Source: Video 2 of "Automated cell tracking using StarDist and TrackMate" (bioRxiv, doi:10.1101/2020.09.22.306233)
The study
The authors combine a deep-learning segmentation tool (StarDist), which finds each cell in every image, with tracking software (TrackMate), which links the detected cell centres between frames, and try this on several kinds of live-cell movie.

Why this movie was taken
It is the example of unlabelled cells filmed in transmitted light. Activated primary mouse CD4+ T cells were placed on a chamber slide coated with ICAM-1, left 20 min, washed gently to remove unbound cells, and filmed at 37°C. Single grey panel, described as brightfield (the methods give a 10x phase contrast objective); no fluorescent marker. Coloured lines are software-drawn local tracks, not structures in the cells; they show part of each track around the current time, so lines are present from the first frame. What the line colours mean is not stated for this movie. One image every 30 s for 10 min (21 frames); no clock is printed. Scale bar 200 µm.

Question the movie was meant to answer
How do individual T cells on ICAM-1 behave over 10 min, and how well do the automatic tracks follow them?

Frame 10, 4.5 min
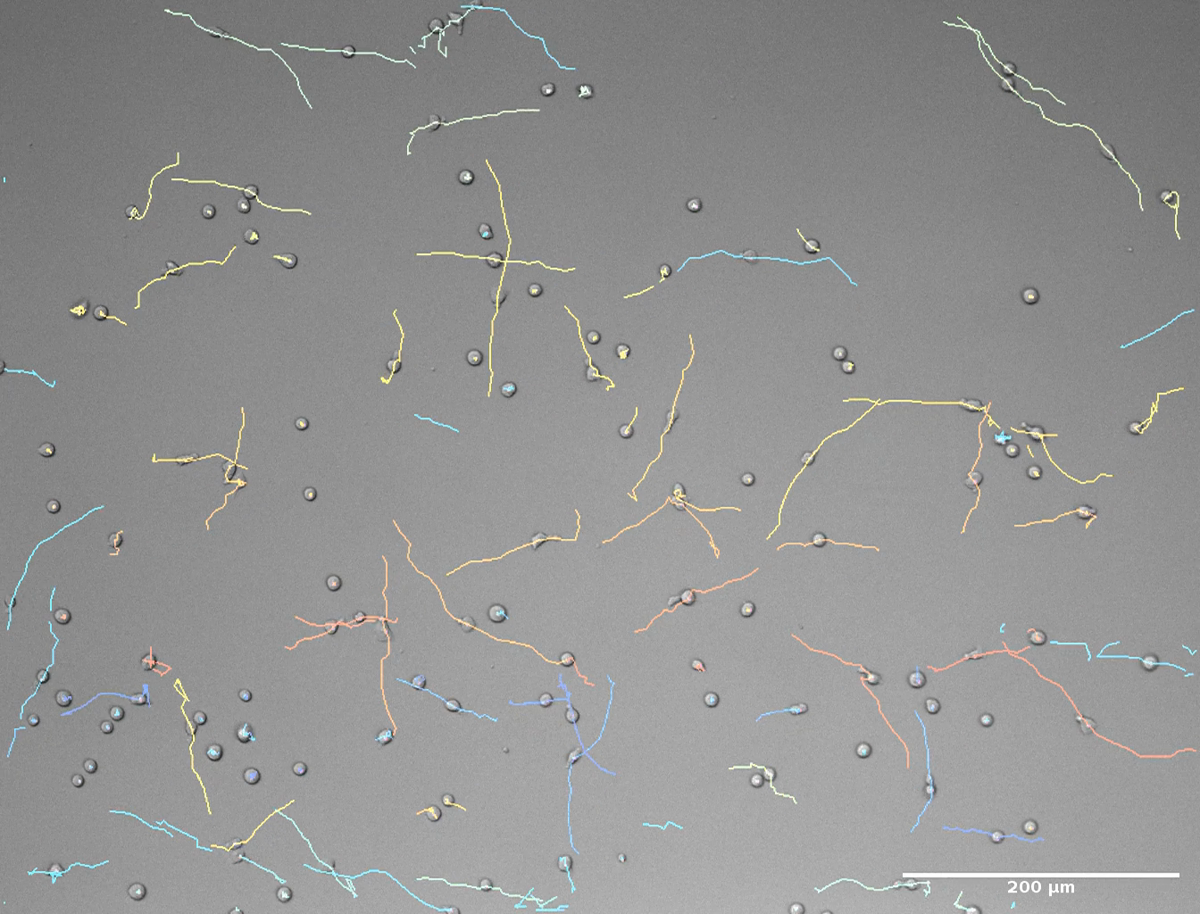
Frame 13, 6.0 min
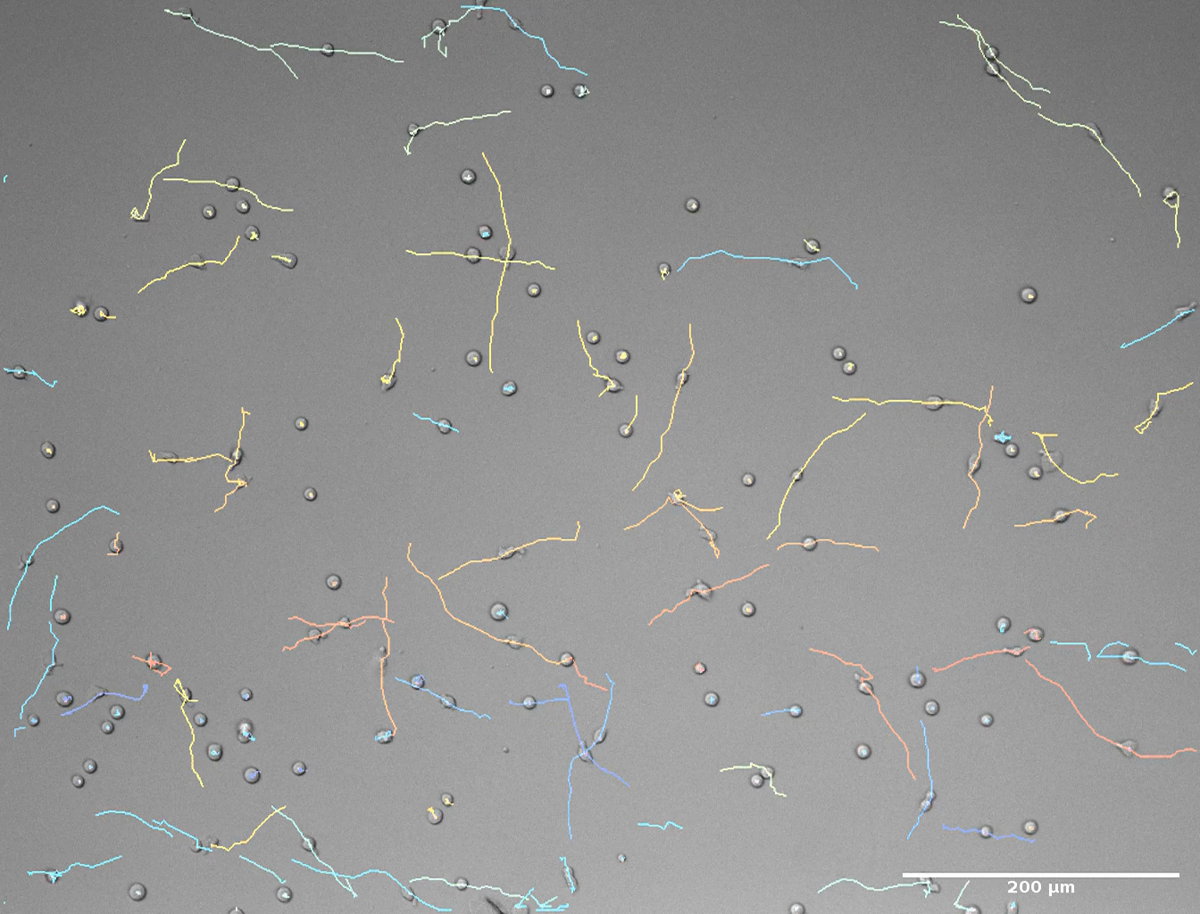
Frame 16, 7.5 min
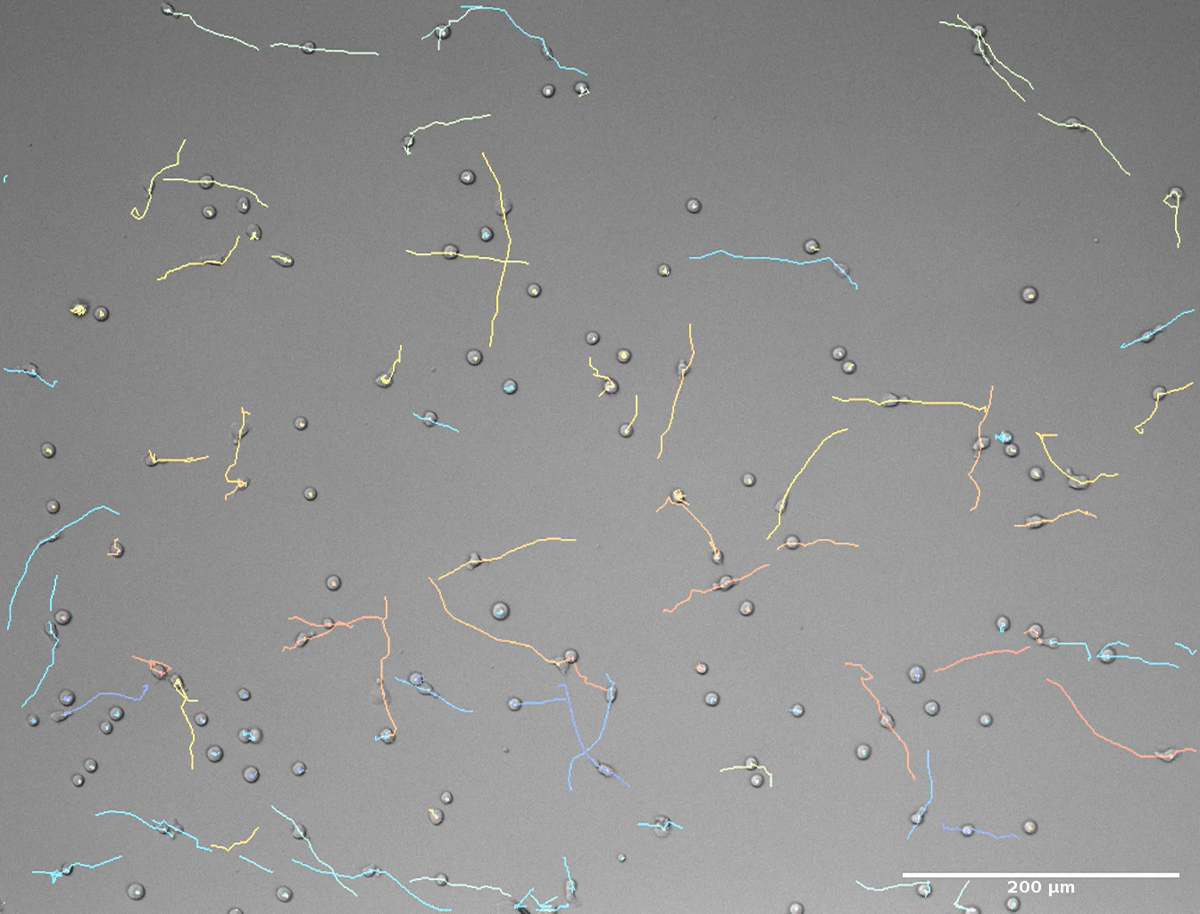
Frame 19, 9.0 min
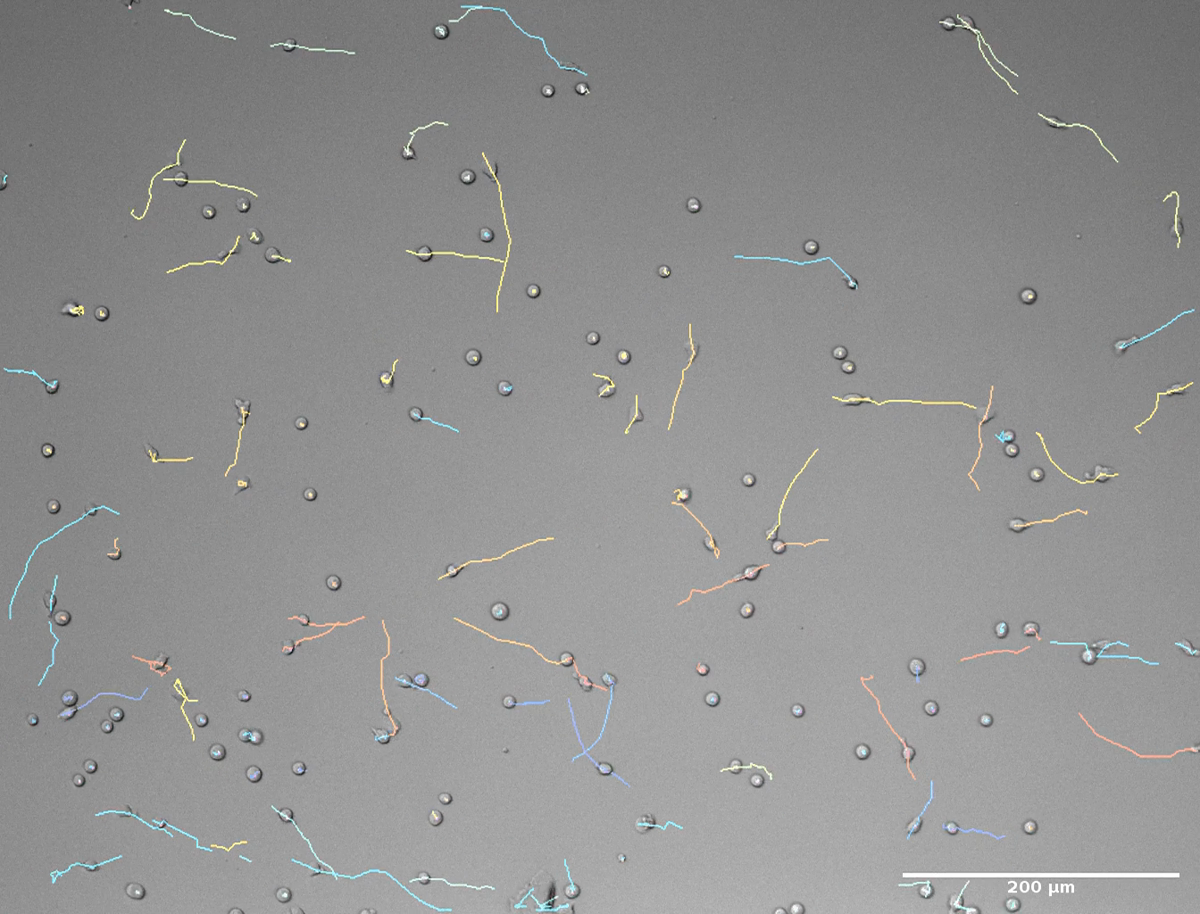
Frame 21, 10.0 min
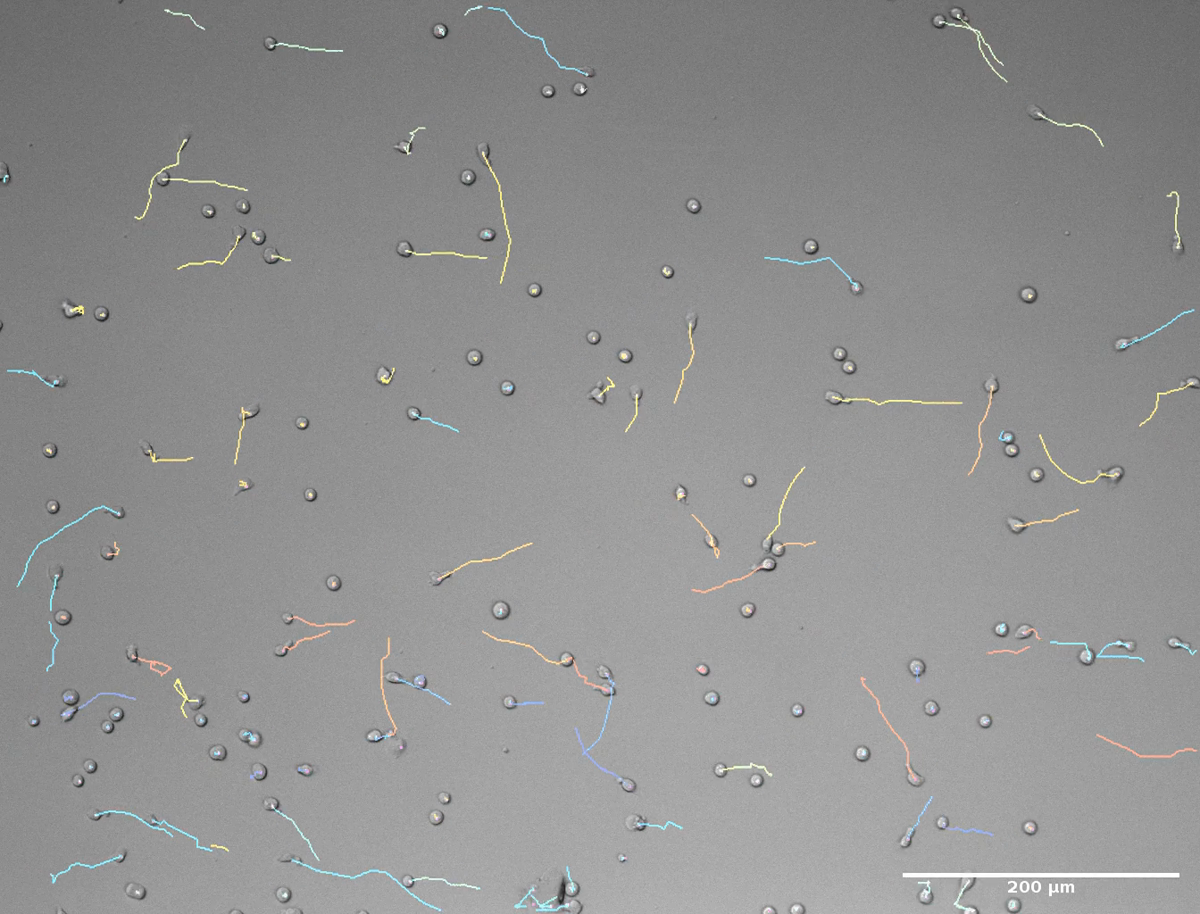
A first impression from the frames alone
A newly landed cell slides and slows almost to a stop over about 4 min, while two others stick where they land. Seen: the cell in focus by 5.5 min first shifts about 7 µm per 30 s on the common heading, then slows unevenly to under about 1 µm/min by 9-10 min, staying round. The two earlier arrivals, one of them large, barely move after focusing. Established: LFA-1 binding can strengthen through affinity change and clustering. Inference: this may be adhesion strengthening on ICAM-1 watched in single cells, with cell-to-cell differences in initial integrin state. A constant-speed slider nearby argues against a general fall in flow.

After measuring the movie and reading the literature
A landed T cell slides, then nearly stops
Of five T cells seen settling onto an ICAM-1-coated surface during filming, three stuck at once, one kept sliding, and one slid about 33 µm and slowed almost to a stop over 4.5 minutes; a gradually firmer grip is plausible for that one cell, but its cause is untested.

What cannot be tested comes first. Whether LFA-1 is involved needs LFA-1 block, an ICAM-1-free surface, beads for flow and many landings; none exists here, and the other two movies have no T cells.

The movie was made to show software tracks of T cells crawling on ICAM-1. Five cells clearly settle into view during it. Three stick where they land, one large cell slides on, and one slides and slows. A sixth candidate proved to be present from the first frame and is withdrawn.

The slowing cell is real. It appears at 5.5 min and travels 31 µm left and 12 µm up by 10 min, with steps per 30 s of 8.9, 4.5, 5.6, 2.4, 4.9, 3.0, 3.5, 0.5 and 1.3 µm, against 0.3-0.7 µm for stationary cells. The decline has rho -0.80 (p=0.007), or -0.71 (p=0.03) without the first step, when the cell was still coming into focus. Among 62 overlapping nine-step windows of other leftward movers, none declines as steeply or ends as slowly, though three reach -0.71.

What moves it is inferred. Of 11 low-eccentricity movers, 8 head within 25° of left (R=0.60, p=0.014), against 10 of 49 elongated track fragments (R=0.08). Drift carrying loosely held cells explains this. Faint ghosts before two landings suggest suspended cells moving at 2.4-3 µm/s, which would make the sliders restrained, but the pairing is not tracked.

Why it slows is open. A general fall in drift is unlikely, because a round cell 126 µm away moved on at about 5-8 µm per step in the same frames. Firmer attachment of some kind is the best account, about 50%. A chance pause after final settling is a serious rival, 25-30%: the near-stop is two steps long, another slider paused for one step and resumed, and the only other sliding arrival does not slow once its own defocused first step is removed. The reader's wider inference, that cells differ in starting integrin state, has no direct evidence.

The source figures and text give only per-track mean speed and straightness. Slowing and strengthening over minutes are established for leukocytes under imposed flow; the nearest paper opened is the review PMC3654224. What is left is one example without applied flow. LFA-1 is reviewed as not supporting rolling under shear, but the force here is unmeasured and probably much gentler.

Verdict: one real event of an ordinary kind, cause untested.

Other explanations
1. Final settling plus irregular weak sliding and a chance pause at the end: about 25-30%. For: fast first step with defocus in 2 of 2 sliding arrivals; pause and resumption at 1008,835; 3 of 62 windows of other sliders reach rho <= -0.71. Against: 0 of 62 reach -0.80 or end as slowly.
2. Local fall in flow: about 10%. Against: the sliders at 572,268 and 1008,835 keep moving. The nearest is 126 µm away, so a smaller local change is not excluded.
3. Active crawling that pauses: about 10%. For: comparable speed, heading slightly off. Against: compact throughout, heading near that of other round movers.
4. Non-specific contact or a patchy surface instead of LFA-1: cannot be separated; part of the 50%.
5. Stage drift, tracking or codec artefact: under 2%. Drift at most 0.05 px; stationary round neighbours such as those 54-123 µm away hold still; the masked grey-value position lies on the drawn track.

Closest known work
NEAREST: PMC3654224 (opened at passages), review: LFA-1/ICAM-1 slow rolling, then arrest, with tightening of contact within a minute and attachment strengthening within minutes. Same: minute-scale slowing and strengthening. Differs: imposed flow, with selectins or chemokines. Left as new: only a single example on an ICAM-1 coat without applied flow or added selectin, cause untested.
PMC2824748 (opened at passages): discusses a model with progressive integrin activation and deceleration before firm adhesion, on an in vitro-like timescale; simulation with chemokine.
PMC3410440 (opened at passages): LFA-1/ICAM-1 reviewed as giving no rolling under shear unless mutated/isolated I domains or an allosteric antagonist are used; the drift here is unmeasured and probably far weaker.
PMC6527389 (opened at passages): T cells crawl upstream on ICAM-1 after arrest under flow; crawling, not passive sliding.
PMC10651737 (opened at passages): review of upstream migration; random motion without flow.
PMC6333317 (Roy 2018, presumed source ref. 17): tried, not in the open collection, unchecked.

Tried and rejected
Stage drift (none). Overlay as motion (masked and re-measured). First-step defocus as the whole effect (decline weaker but present). Global fall in drift (steady sliders). Slowing as a rule for late arrivals (1 of 5 only). Cell at 1036,472 as an arrival: withdrawn, present at frame 1. Other automatic arrival calls checked by eye (988,424 and 848,276) were crawlers re-detected or split. My first heading test counted one cell twice (n=12, R=0.63); replaced by 11 unique tracks (R=0.60, p=0.014). Ghosts as a flow measurement: kept as inference only.

